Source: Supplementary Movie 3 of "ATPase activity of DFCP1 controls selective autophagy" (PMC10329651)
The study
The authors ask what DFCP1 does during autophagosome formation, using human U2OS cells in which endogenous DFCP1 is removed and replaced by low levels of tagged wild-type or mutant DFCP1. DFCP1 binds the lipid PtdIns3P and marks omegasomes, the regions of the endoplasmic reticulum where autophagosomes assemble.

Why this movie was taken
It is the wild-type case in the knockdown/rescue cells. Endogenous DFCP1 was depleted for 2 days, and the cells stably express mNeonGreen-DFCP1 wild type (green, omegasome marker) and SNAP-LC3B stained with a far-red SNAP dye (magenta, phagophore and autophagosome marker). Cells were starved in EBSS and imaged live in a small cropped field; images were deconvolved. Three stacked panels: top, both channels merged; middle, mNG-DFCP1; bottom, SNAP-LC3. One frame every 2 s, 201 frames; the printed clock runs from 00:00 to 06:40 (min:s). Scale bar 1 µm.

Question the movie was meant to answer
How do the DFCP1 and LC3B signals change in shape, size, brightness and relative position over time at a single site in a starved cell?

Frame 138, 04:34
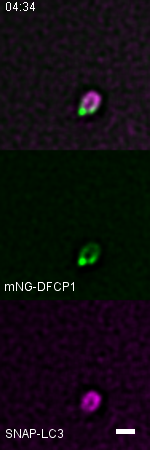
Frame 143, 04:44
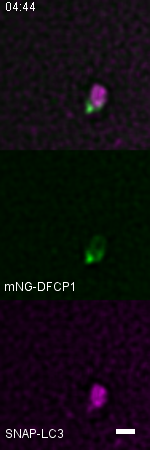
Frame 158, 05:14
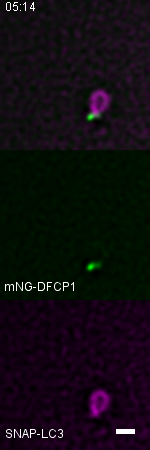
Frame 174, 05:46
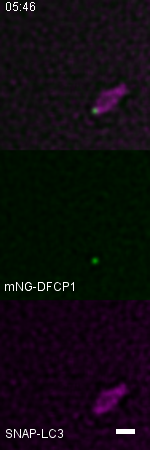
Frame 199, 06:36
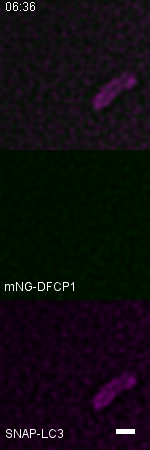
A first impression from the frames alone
DFCP1 stalk condenses into a bright round spot just before the LC3 body loses its ring shape. Seen: at 05:14 DFCP1 is a short stalk. By 05:20 it is one compact, very bright spot touching the tapered LC3 tip, and by 05:30 it is clearly dimmer. LC3 is a smooth ring at 05:20 (to 05:24 by the notes), but broad and irregular by 05:30 and a spindle at 05:46. Inference: condensation may mark the last neck constriction, sealing or an ER-detachment step, after which the membrane changes mechanical state, for example becoming slack or losing a shape constraint. Focus and chance order remain possible in one event.

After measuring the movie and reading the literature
Last DFCP1 dot precedes a misshapen LC3 body
In this recording the ER ring that helps build an autophagosome shrinks to one last dot shortly before the new autophagosome loses its ring look, but only two of five normal events that could be judged show that order.

What is missing comes first: no closure marker, ER marker or z-stack accompanies this movie, so sealing, detachment and membrane tension cannot be tested.

Autophagosomes grow out of a ring of ER marked by DFCP1. The ring tightens and vanishes, leaving an LC3-coated body. Does DFCP1 first condense into a special bright dot, and does that free the LC3 body to lose its ring shape?

The condensation is real in this one event. Between 05:16 and 05:18 the last trailing light disappears, and the signal's long-axis spread drops from 2.8 to 2.1 px within two frames. The trailing light had already been thinning for about 20 s.

The brightness is not special. Core light was as high at frames 149-150, and the display is clipped. Total DFCP1 falls steadily, from above 20,000 before 04:38 to 8246 just before the dot and 4346 by 05:30. The dot is what remains of a shrinking structure.

The LC3 change is real but gradual. Rim contrast drops at about 05:26, and clear elongation is best placed at 05:38 (05:32-05:46); a gradual-onset fit allows elongation to begin before the dot. LC3 area grows almost linearly at constant total LC3, without a clear break.

The order is seen in 2 of 5 wild-type events that could be judged. The second is the event shown in both Movies 1 and 2, where a DFCP1 patch precedes distortion of the p62 body by about 10 s. One is tied: in Fig. S5a the compact dot and the loss of a smooth LC3 ring share one 12-s still, although LC3 was already elongated. Two go against it: Movie 4 wild type keeps an LC3 ring as DFCP1 fades, and in Fig. S4f LC3 is elongated beside a DFCP1 crescent. The one scorable mutant, Movie 4 K193A, also goes against it.

One point favours the first reader: in Fig. S5a the phagophore marker WIPI2 is gone when the dot is compact, so the dot may fall near closure. But bodies carrying syntaxin 17 are ring-shaped and open cups can be elongated, so losing the ring does not report sealing.

The source paper already describes and draws the collapse to a final dot that disappears, as does the authors' commentary. What is left is an 8-20 s lag in one event. Best reading: ordinary late constriction with loosely timed LC3 reshaping (about 75%, inferred).

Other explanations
1) The dot marks final neck sealing or ER detachment and thereby frees the LC3 membrane to deform. Needed tests that cannot be run here: a closure marker (CHMP2A/VPS4 or STX17), an ER marker, z-stacks, many aligned events. FOR: order and 8-20 s lag here; Movie 1/2 WT, DFCP1 a patch by 03:08-03:10 and p62 body misshapen by 03:18; Fig. S5a, WIPI2 is faint at 204 s and gone at 216 s, when the dot is compact, and WIPI2B loss is treated as the end of the unclosed stage, so the dot may fall near closure in time. AGAINST: Movie 4 WT LC3 keeps a hole at frames 76-88 as DFCP1 fades, with no round bright dot; Movie 4 K193A LC3 irregular at frames 122-134 before DFCP1 is round (about 134-144); Fig. S4f WT LC3 elongated at 160 s beside a DFCP1 crescent. STX17-positive bodies are ring-shaped, so closure need not end the ring. Probability 0.12; that the dot is merely near closure in time is more likely but untested.
2) Focus or orientation change: stalk turned end-on and LC3 cut at another level. FOR: single-plane deconvolved display, core light flickers by about 20%. AGAINST: the stalk does not return, LC3 total is steady, and detrended DFCP1 core does not covary with LC3 total (rho -0.09, p 0.52) or LC3 peak (0.12, p 0.40); this does not exclude rotation. Probability 0.1 as main cause.
3) Display clipping explains part of 'very bright', not the width change. 4) Bleaching cannot give a 2-s width change. Together 0.03.

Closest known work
Nearest: PMC10329651 (opened; source): same collapse to a last dot on the LC3 body; does not time LC3 shape. PMC10761139 (opened, passages; authors' commentary): the omegasome 'gradually constricts to form one or two ZFYVE1 dots' as the phagophore extrudes; no LC3 shape timing seen. PMC10762205 (opened, passages): phagophores are vertically elongated cups before closure, by EM and live GFP-LC3; no DFCP1 timing seen. PMC11152571 (opened, passages): STX17, recruited around closure, marks ring-shaped LC3 bodies, after loss of ATG5/WIPI2B; no DFCP1 dot timing seen. PMC6054611 and PMC9562894 (search results only, not opened): CHMP2A in closure; omegasome puncta shrink and disappear when the autophagosome is complete. Left as new: only the 8-20 s lag in one event, which does not hold across the events counted.

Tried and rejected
Rejected: spot brightness as a unique peak (equal or higher core light at f149-150, similar at f155); DFCP1 accumulation (total falls); a clear break in LC3 area at f160 (best hinge f169, range f163-176, residual gain only 1.19; over f110-201 the best hinge is f137); common focus flicker (no covariance); duplicated frames (none). Kept as evidence against the reading of independent timing: the 2-s width step, the ring-contrast drop at f164, the Movie 1/2 order, and WIPI2 loss by the dot stage in S5a. Automated tracking in Movies 1, 2 and 4 was unreliable where signals were clipped, merged or dim, or picked up neighbours; Movie 1 DFCP1 stayed wide in it (major SD about 2.8-3.8), so that event has a patch rather than a round dot. Those events were judged by eye, and S4f and S5a only from stills. Movies 5 and 6 were not opened (no LC3 channel).

